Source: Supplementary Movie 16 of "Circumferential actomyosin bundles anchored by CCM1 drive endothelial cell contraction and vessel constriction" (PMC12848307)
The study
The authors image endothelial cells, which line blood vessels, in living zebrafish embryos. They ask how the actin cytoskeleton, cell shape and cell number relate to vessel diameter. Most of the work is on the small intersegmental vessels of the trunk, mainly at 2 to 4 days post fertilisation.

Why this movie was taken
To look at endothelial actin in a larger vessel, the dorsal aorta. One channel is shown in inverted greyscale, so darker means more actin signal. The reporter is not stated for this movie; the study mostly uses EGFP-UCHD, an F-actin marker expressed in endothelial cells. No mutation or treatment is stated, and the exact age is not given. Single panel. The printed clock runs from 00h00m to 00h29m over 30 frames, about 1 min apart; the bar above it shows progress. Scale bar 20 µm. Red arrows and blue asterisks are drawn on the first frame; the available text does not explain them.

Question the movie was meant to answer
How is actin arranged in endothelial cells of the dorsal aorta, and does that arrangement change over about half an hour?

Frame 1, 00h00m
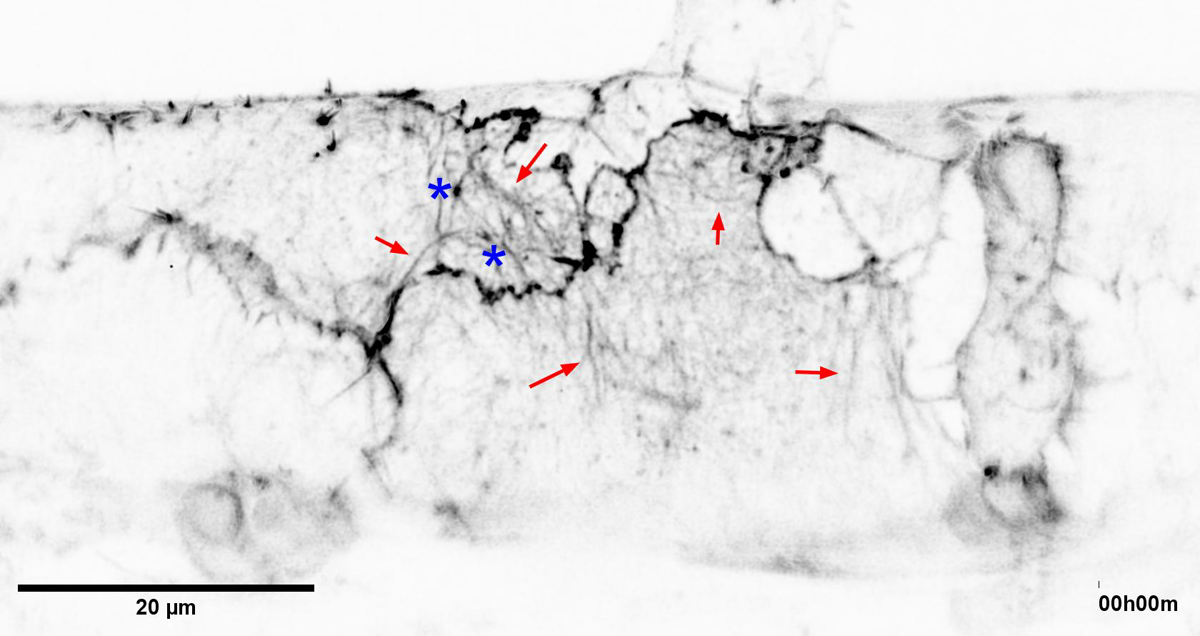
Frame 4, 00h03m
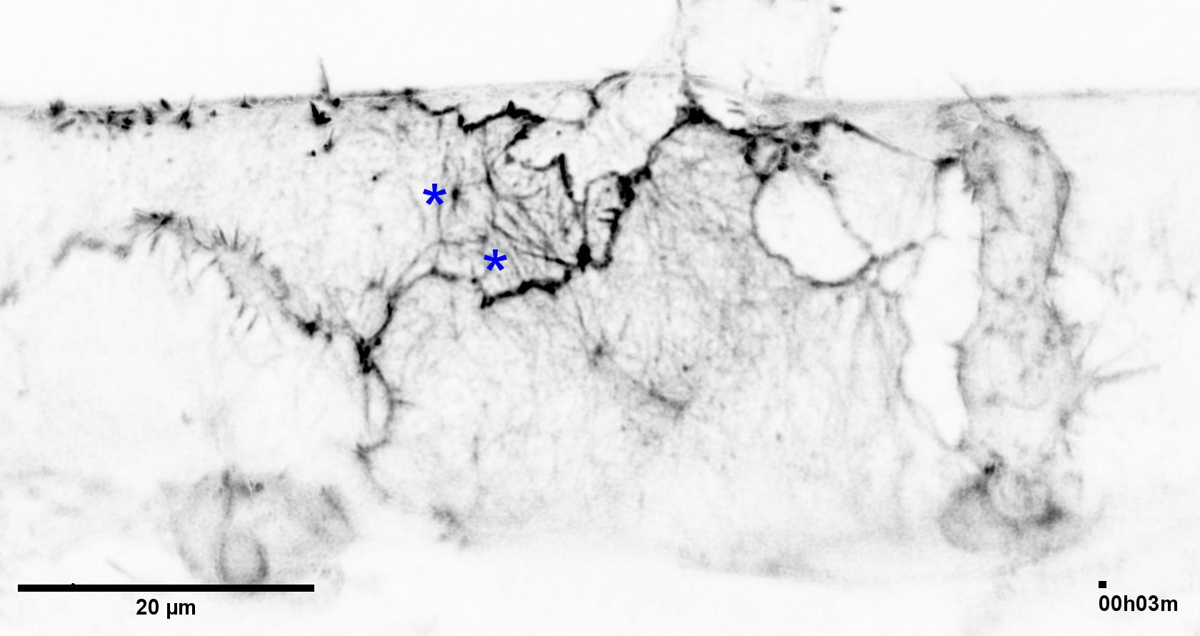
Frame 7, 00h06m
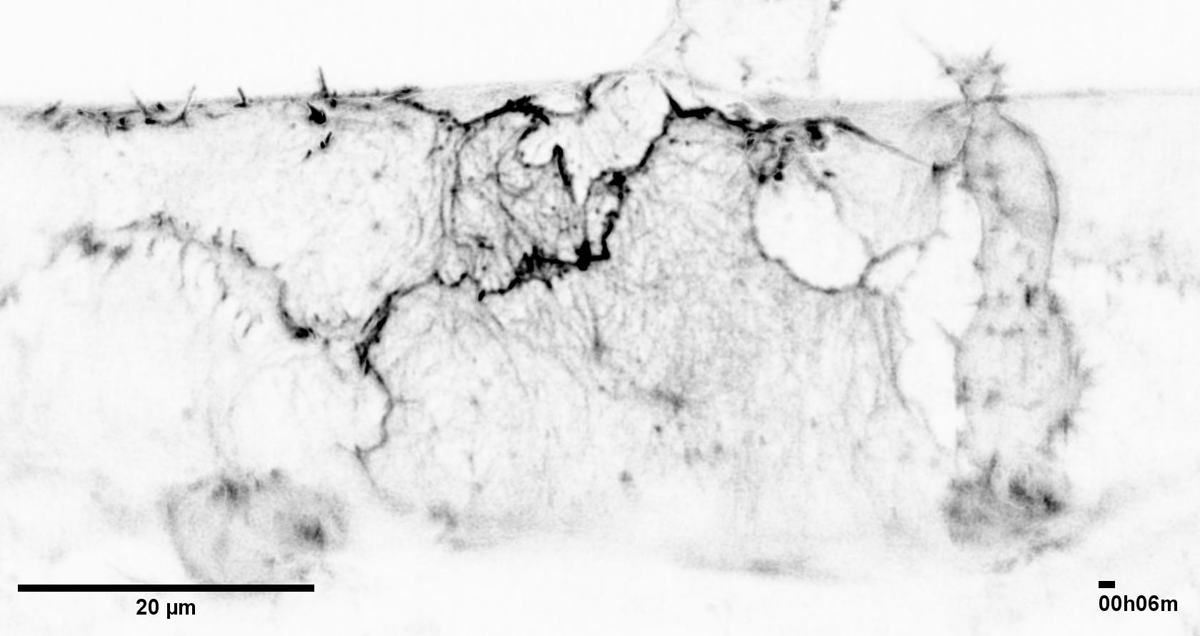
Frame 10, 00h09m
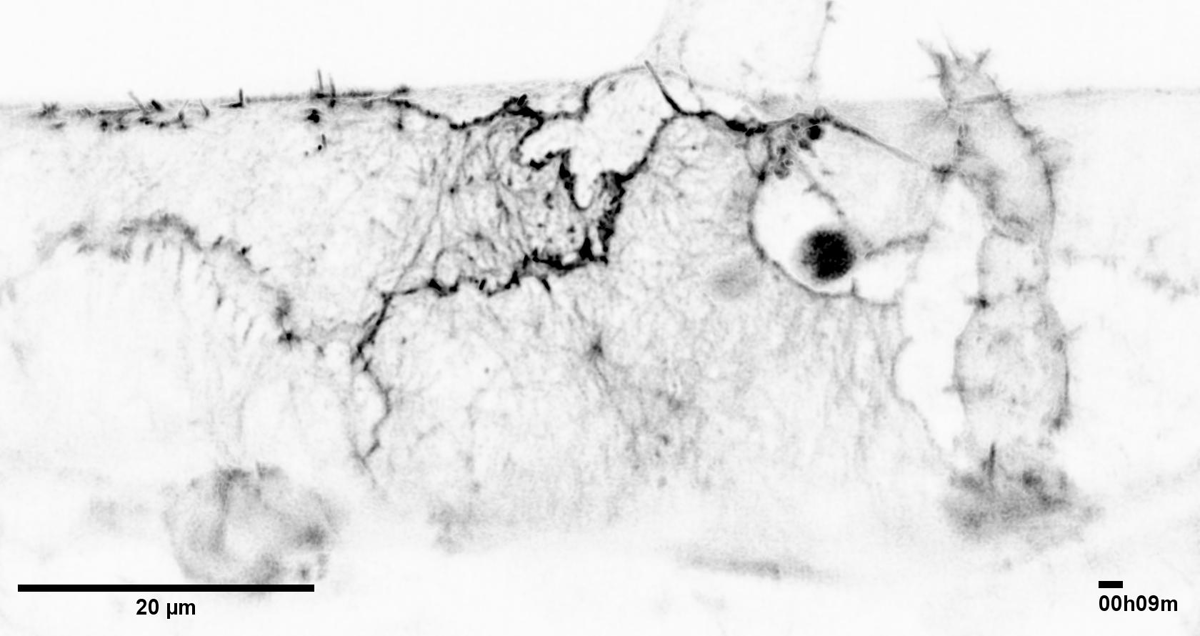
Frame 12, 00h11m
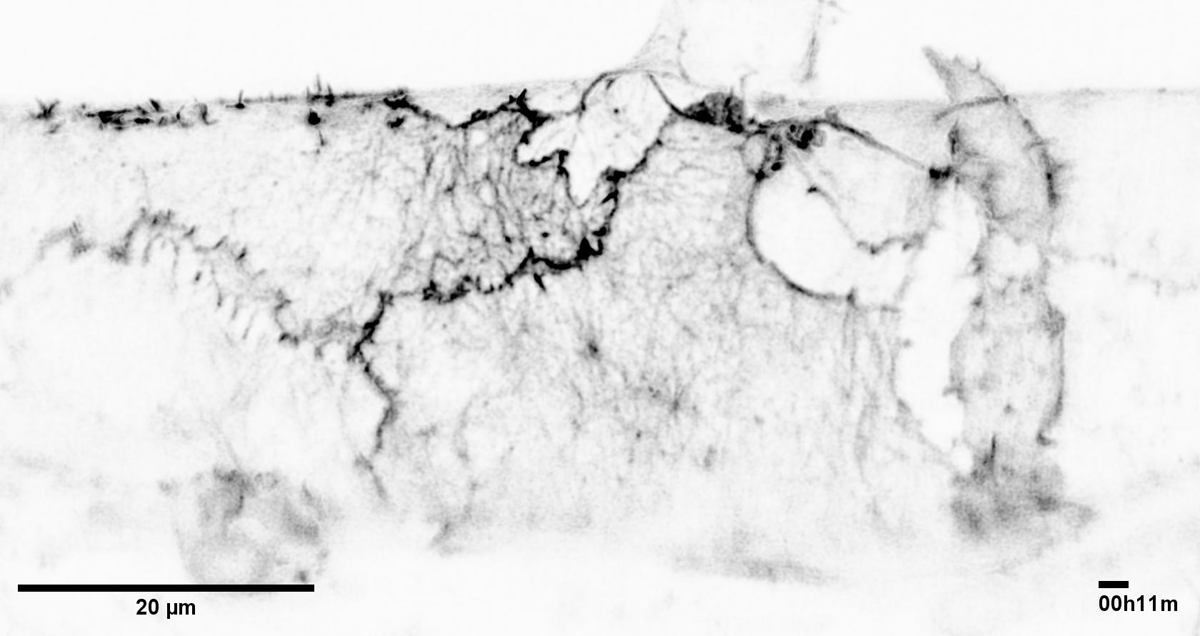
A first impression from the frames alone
Thin bundles may be oriented by the nearest border rather than by the vessel axis. Strands below the node run steeply across the vessel where the border lies nearly along it. The comb that sharpens at 25-29 min leaves an oblique border and is itself slanted, roughly perpendicular to that border. Bundles beneath the rounded pale area also run away from its lower edge. Circumferential bias could therefore arise because long borders happen to lie along the vessel, with bundles growing or pulling at right angles to their anchorage. That would be a local rule producing a vessel-scale pattern, with no need for cells to sense circumferential direction. This is inferred by eye from a few groups of strands.

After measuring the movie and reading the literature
Nearest cell border does not set every strand's angle
In one aorta cell, thin actin strands ran closer to the around-the-vessel direction at three of the five border stretches that could tell, and closer to a right angle with the border at the other two, so neither rule alone fits.

This is one cell in one movie, and the tests that would settle it (many cells, strands traced to their anchors, a perturbation) could not be run.

The reader suggested that thin actin bundles in an aorta cell point at right angles to the nearest cell border, and that the around-the-vessel bias is a by-product of long borders lying along the vessel. Only oblique and steep borders can decide. I traced the border, detected strands, and compared each with the border normal and the circumferential direction after unwrapping. Strands planted by either rule were recovered.

Of the reader's three examples, one stands. The comb lies at 135-145 deg in frames 26-30 against a border normal of 144 deg, and strengthens late; frame 25 is spoiled by a dark smear, probably a blood cell. Strands below the node cannot separate the rules. Those under the pale area do not fit: 88 deg [78,98] where the slanted border predicts 58.

Of five border stretches that can tell, three sit closer to circumferential and two closer to the normal. The clearest against the rule is the right steep border: it predicts 19 deg, strands run at 92 [86,99]. The clearest for it is the left wall of the pale area: predicted 11, found 12 [-6,33]. Counted singly, detections split 47% to 53%, almost even. The mixture fit is more structured: beyond 2.5 um from a border the normal share is zero against 43% circumferential; nearer, the two are level, 33% and 30%. Outside the narrow neck it is 5% against 51%; inside, 30% against 10%. Noise alone gives 19% circumferential outside the neck, 39% at the right border, and 12% normal in the neck, so the neck signal is modest and the right border is less decisive than its angle suggests. At steep borders, circumferential and border-parallel can hardly be told apart.

The other movies cannot separate the rules: borders follow the axis, and measured alignment was weak. What is seen by eye there points both ways.

The paper's figure for this movie labels circumferential actin and asters, without angles. The positive idea is already in its simulation: where filaments are anchored sets bundle direction. In fly trachea, tension sensing was favoured over a junctional cue.

So the border rule holds at some stretches of this cell and fails at others; it does not explain the circumferential bias by itself. A short-range border effect over a separate circumferential bias is the best account, at about even odds. The angles are seen; the causes are not tested.

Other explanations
(a) General nearest-border-normal rule (the reader's). For: comb 135-145 against normal 144; 2 of 5 stretches; near share 0.33. Against: 3 of 5 stretches, zero share beyond 2.5 um. About 10%.
(b) Angle set by the border where a strand is anchored, not the nearest. For: right-hand strands start at the flat end of the underside, so the right border does not exclude this. Against: slanted underside, 30 deg off its normal. Not testable here. About 15%.
(c) Strands span the shortest gap between facing borders. Fits the neck; no test run.
(d) Strands parallel to steep borders, or border haze. For: right border 23 deg from parallel against 17 from circumferential; noise gives 0.39 there. Against: the slanted underside, where parallel would be 148 deg and strands are 88, and the visible separate long strands.
(e) Fans from asters near (595,350) and (675,405); the paper marks asters in this field. May add to the group below the node.
(c)-(e) together about 25% as the main account.

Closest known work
PMC12848307 (source, opened): nearest. Same movie, and the anchoring-sets-orientation idea in simulation. Left as new: only a measurement of strands against oblique borders in one aorta cell, with a mixed outcome.
PMC10808230 (opened): fly tracheal tube; clusters sensing anisotropic tension, junctional RhoGEF2 cue not seen at the embryonic stages. Same contest, different tissue.
PMC6105311 (opened): unwrapped zebrafish aorta; actin enriched at contacts perpendicular to flow during blood stem cell emergence. Same vessel and stage; junctional belts, not cortical strands.
PMC2845098 (opened): cultured endothelium, stress fibres ending at junctions. Same end-on anchorage; flat culture.
PMC4661603 (search abstract only): tensile punctate cadherin junctions.

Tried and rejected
Pixel-level angle test: contaminated by border edges, replaced by strand detection. It was mixed too: at borders 40-65 deg from the axis rule, strands were nearer the normal (top 10%: 34.9 against 42.7 deg), at 65-90 deg nearer circumferential (49.4 against 35.4). Unwrapping changes little. The window-5 border leaked and was repaired by hand. Pooled orientation in Movies 5-7 was too weak. Comb frame 25 dropped. Frames 1-4 left out because drawn marks cover strands. No gap-spanning test.

